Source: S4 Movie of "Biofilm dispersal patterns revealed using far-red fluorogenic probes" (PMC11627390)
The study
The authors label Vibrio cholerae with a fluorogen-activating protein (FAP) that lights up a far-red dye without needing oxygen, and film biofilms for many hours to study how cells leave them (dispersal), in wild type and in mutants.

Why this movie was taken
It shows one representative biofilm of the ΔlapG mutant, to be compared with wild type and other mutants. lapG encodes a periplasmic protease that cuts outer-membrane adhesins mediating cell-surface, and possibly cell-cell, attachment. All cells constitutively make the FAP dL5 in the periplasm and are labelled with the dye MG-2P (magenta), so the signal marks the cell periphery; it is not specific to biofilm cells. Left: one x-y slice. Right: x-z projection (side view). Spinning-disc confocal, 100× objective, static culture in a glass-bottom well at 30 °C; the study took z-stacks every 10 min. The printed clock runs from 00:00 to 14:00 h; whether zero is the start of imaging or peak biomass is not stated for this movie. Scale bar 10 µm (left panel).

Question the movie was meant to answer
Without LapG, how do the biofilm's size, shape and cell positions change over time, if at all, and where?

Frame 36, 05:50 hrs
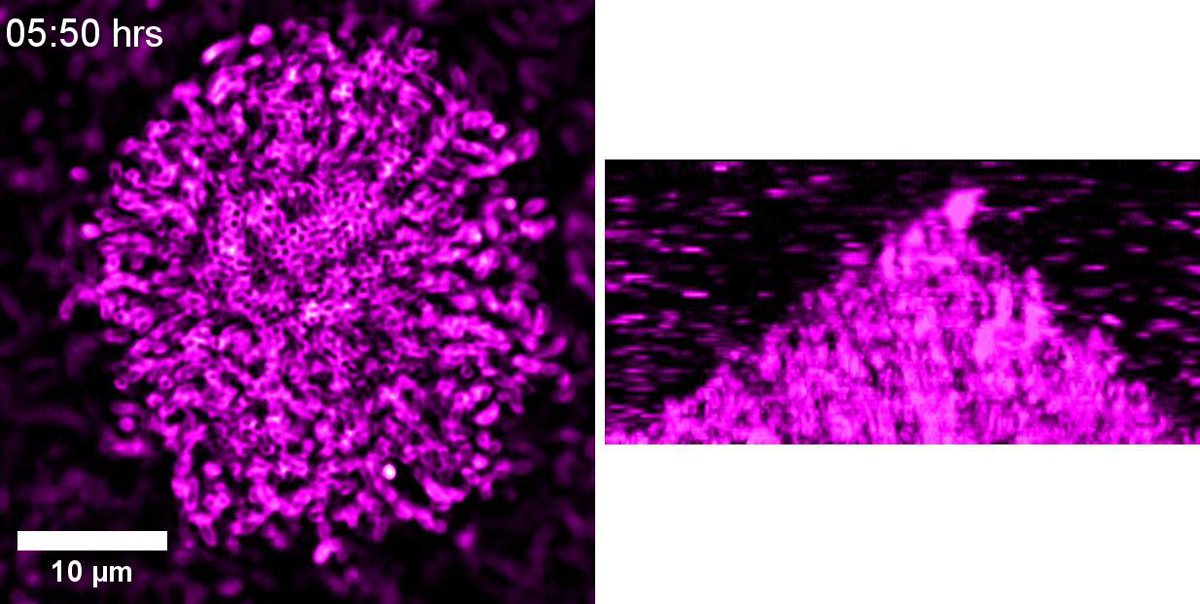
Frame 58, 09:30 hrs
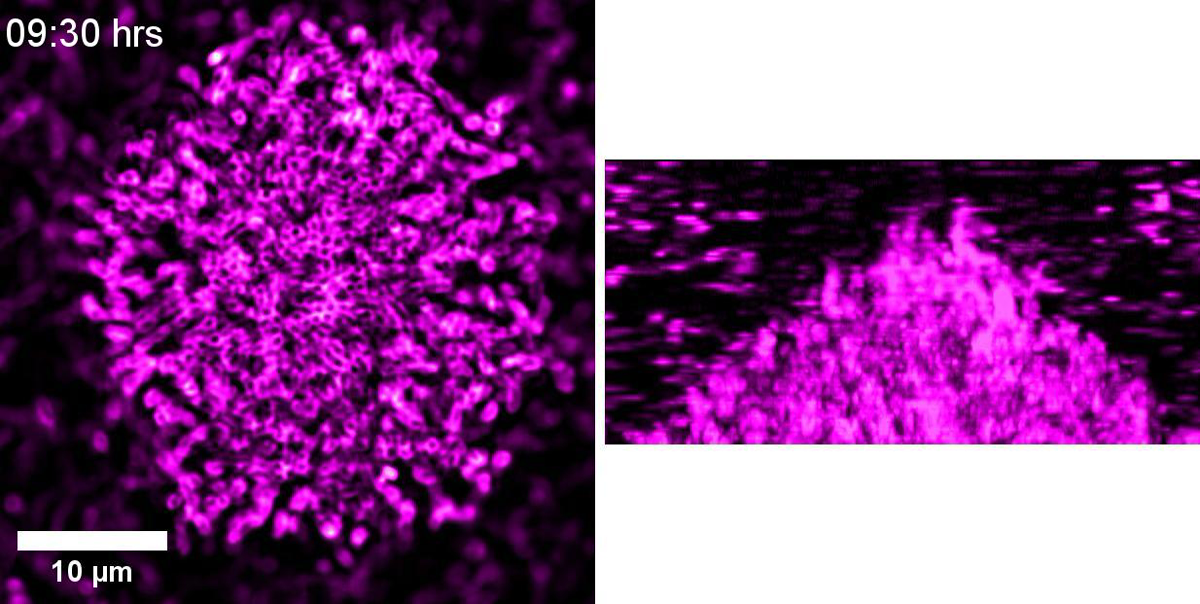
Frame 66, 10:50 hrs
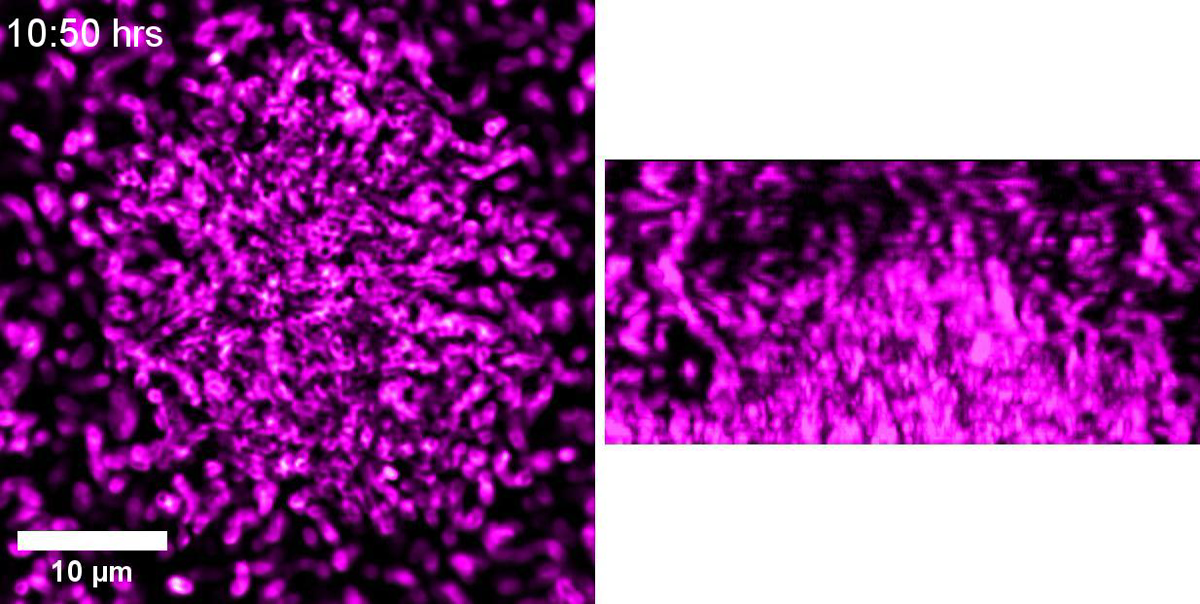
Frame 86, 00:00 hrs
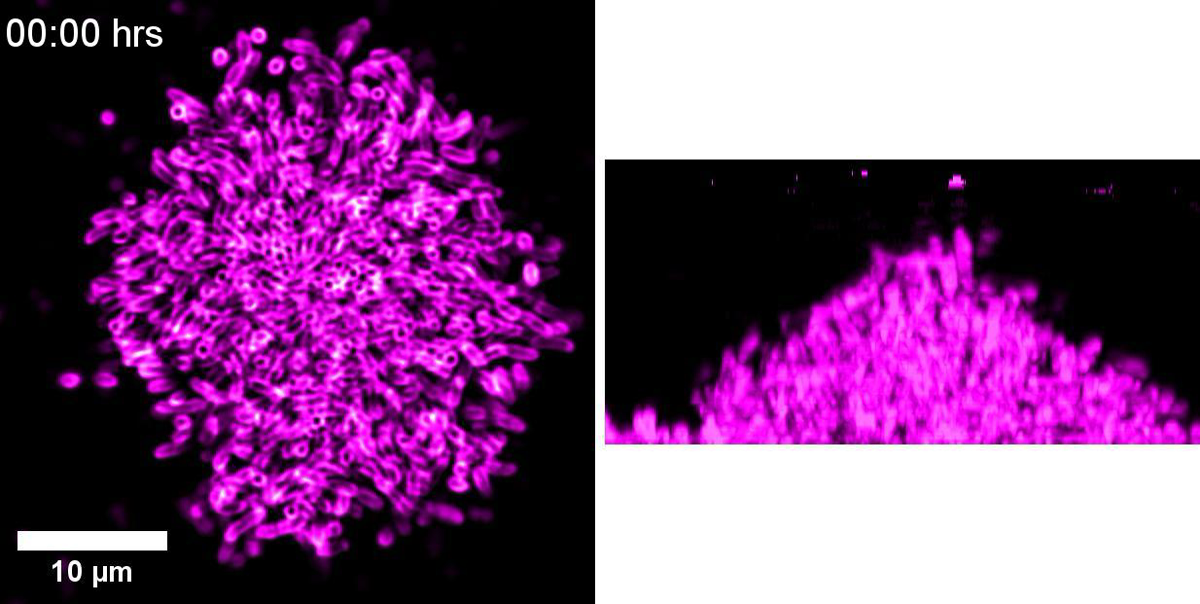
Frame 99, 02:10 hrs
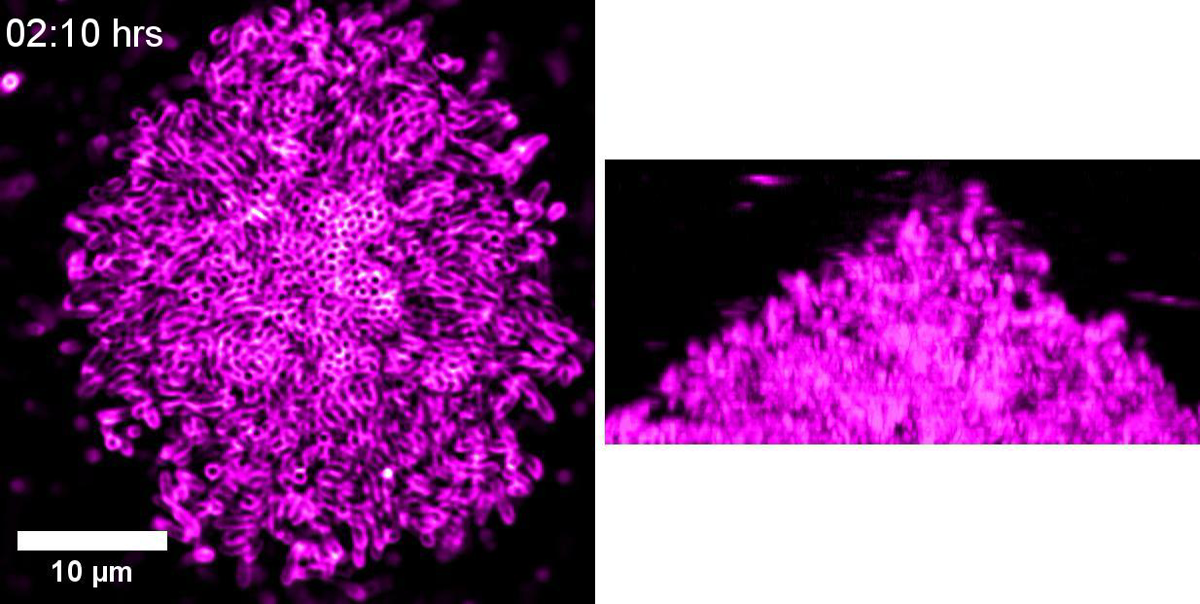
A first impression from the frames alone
Swimming arrest and a change in core-cell outlines fall in the same window. Until about 10:30 the free cells leave thin streaks. At 10:40 they begin to appear as separate rods, and by 10:50 they fill the side view. Between 10:40 and 11:20 the core's fine periplasmic mesh becomes short, rounded profiles with darker space between them. Free and matrix-embedded cells do not share attachment, so a shared trigger in the medium is a reasonable inference, such as loss of oxygen or of proton motive force. The FAP label does not need oxygen, so the cells would stay visible through anoxia. Notes on the wild-type, ΔcheY and ΔrbmB movies report the same arrest, so it is probably not caused by losing LapG. The competing reading is that slow cells above and around the core add out-of-focus light and blur the outlines.

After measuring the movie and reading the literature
Swimmers stop as biofilm cell outlines change
Late in the cholera-biofilm movies free swimming cells abruptly become nearly still, and in the lapG-mutant movie (more weakly in the wild-type one) many hollow outlines of cells still held in the biofilm blur into filled or spotty profiles at about the same time; whether one cause links the two is untested.

Vibrio cholerae leaves its biofilm by swimming, so what happens when swimming itself ends matters for reading dispersal movies. No test of cause was possible here; what follows is timing and appearance.

In the ΔlapG movie (one 85-frame sequence looped four times) free cells draw thin single-plane streaks until 10:30, span several optical planes at 10:40 and fill the side view by 10:50. The fluid's anisotropy falls from about 3.5 to 1.3, then below 1. They have slowed enough to be caught repeatedly; speed is unmeasured. The same arrest appears in 4 of 4 other long movies: wild type, ΔcheY, ΔrbmB and, less cleanly, ΔrbmA. Losing LapG is not its cause.

The held core changes too, but less generally. Pooled over an 11 µm ΔlapG core, hollow outlines drop from 26 to about 8 over frames 65-70, and skew and brightness step at frame 65, well beyond earlier steps. Split into nine boxes, only three (holes) and four (skew) pass a strict null, though all move the same way. Outlines had been declining for hours. Wild type shows a smaller pooled step. ΔcheY and ΔrbmB show none, so the pairing holds in 2 of 4 testable movies.

Is it blur from stalled cells? Simulated haze did not remove holes. Blur strong enough to do so lowered contrast and skew, whereas both rose, and the mesh band was lost (x0.55) more than finer bands (x0.84). The new core pattern is steadier than before, unlike drifting overlay. Denoise.ai and top-hat processing remain an untested doubt, so I keep 28% for optics or processing and 23% for coincidence.

A shared late-stationary trigger is my leading reading at about 42%, as inference. The missing steps in ΔcheY and ΔrbmB count against it. Oxygen is not shown: mNeonGreen dims from about 9 h of growth, hours earlier. Nutrient exhaustion or acidification fit as well.

The paper notes planktonic cells appearing 'spontaneously' at high levels and credits dispersal; it may be describing this event. In Figs 1-5, all viewed, nothing marks an arrest or outline change. The nearest paper opened, on E. coli, says starving bacteria reach plasmolysis, citing work I could not open. What is left as new is modest: the near-coincidence with swimming arrest, in two V. cholerae biofilms.

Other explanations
1. Blur, out-of-focus light or processing (about 28%). For: same onset; ΔlapG core lies under a newly still crowd; Denoise.ai and top-hat filtering may respond to it; core mean falls and the 1.4-3 cycles/µm bands all fall. Against: simulated haze (0.3-1.0 µm) leaves holes at 25-28 (real 26 to 7.5) and pushes skew to -0.38 to -0.45 (real +0.07). Gaussian blur of 0.15 µm matches hole loss (7.8) but lowers contrast to 46 and skew to -0.26; real contrast rises 60 to 62. Blur would hit the finest band most, yet the mesh band fell most. Simulations used already processed frames, so not decisive.

2. Chance overlap of a gradual stationary-phase shape change with a separate arrest (about 23%). For: hours of prior decline; no step in ΔcheY or ΔrbmB. Against: pooled ΔlapG step far beyond null.

3. Focus jump or splice (about 3%). Against: the same cell groups stay recognisable and the side-view base holds.

4. LapG-specific arrest (about 2%). Against: arrest in wild type and three other mutants. A LapG-dependent size of core change cannot be excluded with one movie.

5. Remaining 2%: other. FAP or dye relocation cannot be separated from shape change and sits inside the main reading.

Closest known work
OPENED. PMC11627390 (source): same data; notes free cells becoming numerous and credits dispersal; no arrest or outline change in what I read. PMC9728487 (keyword passages): E. coli envelope matters for starvation survival; it says bacteria reach 'plasmolysis in starvation', citing Shi et al. 2021, 'Starvation induces shrinkage of the bacterial cytoplasm'. Same: starvation separates cytoplasm from envelope, which would fit rings turning spotty. Different: E. coli, no biofilm, no swimming readout. PMC6092124: opened for oxygen, no match; not useful.

NOT OPENED. PMC8214708 (Shi et al. 2021): probably the nearest result; tried, not in the open collection; title seen only. PMC4398553 (abstract): V. cholerae motor uses sodium-motive force. PMC7768729 (abstract): motility needed for dispersal. PMC4811941 (abstract): oxygen and starvation affect V. cholerae dormancy.

Left as new: near-coincidence of swimming arrest and pooled outline change in 2 of 4 testable V. cholerae biofilm movies. Swimming stopping on oxygen or energy loss is known to me from memory only.

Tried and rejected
Annulus template count rose rather than fell, since it also accepts filled cells; replaced by hole topology, which finds the obvious early mesh (50-75 holes). Occupancy step as arrest time: noisy in ΔlapG and ΔrbmB; replaced by anisotropy change point, itself unreliable in ΔrbmA. Nine-box test weakened the claim: 3/9 and 4/9 in ΔlapG, none in ΔrbmB. Core high-pass SD showed no drop at the arrest. ΔcheY skew and mean change points fall at frame 43 and ΔrbmB at 77, not at their arrests. Wild-type single-cell crops too saturated to measure width. Loop boundary rejected. Literature search was limited and proves no absence.

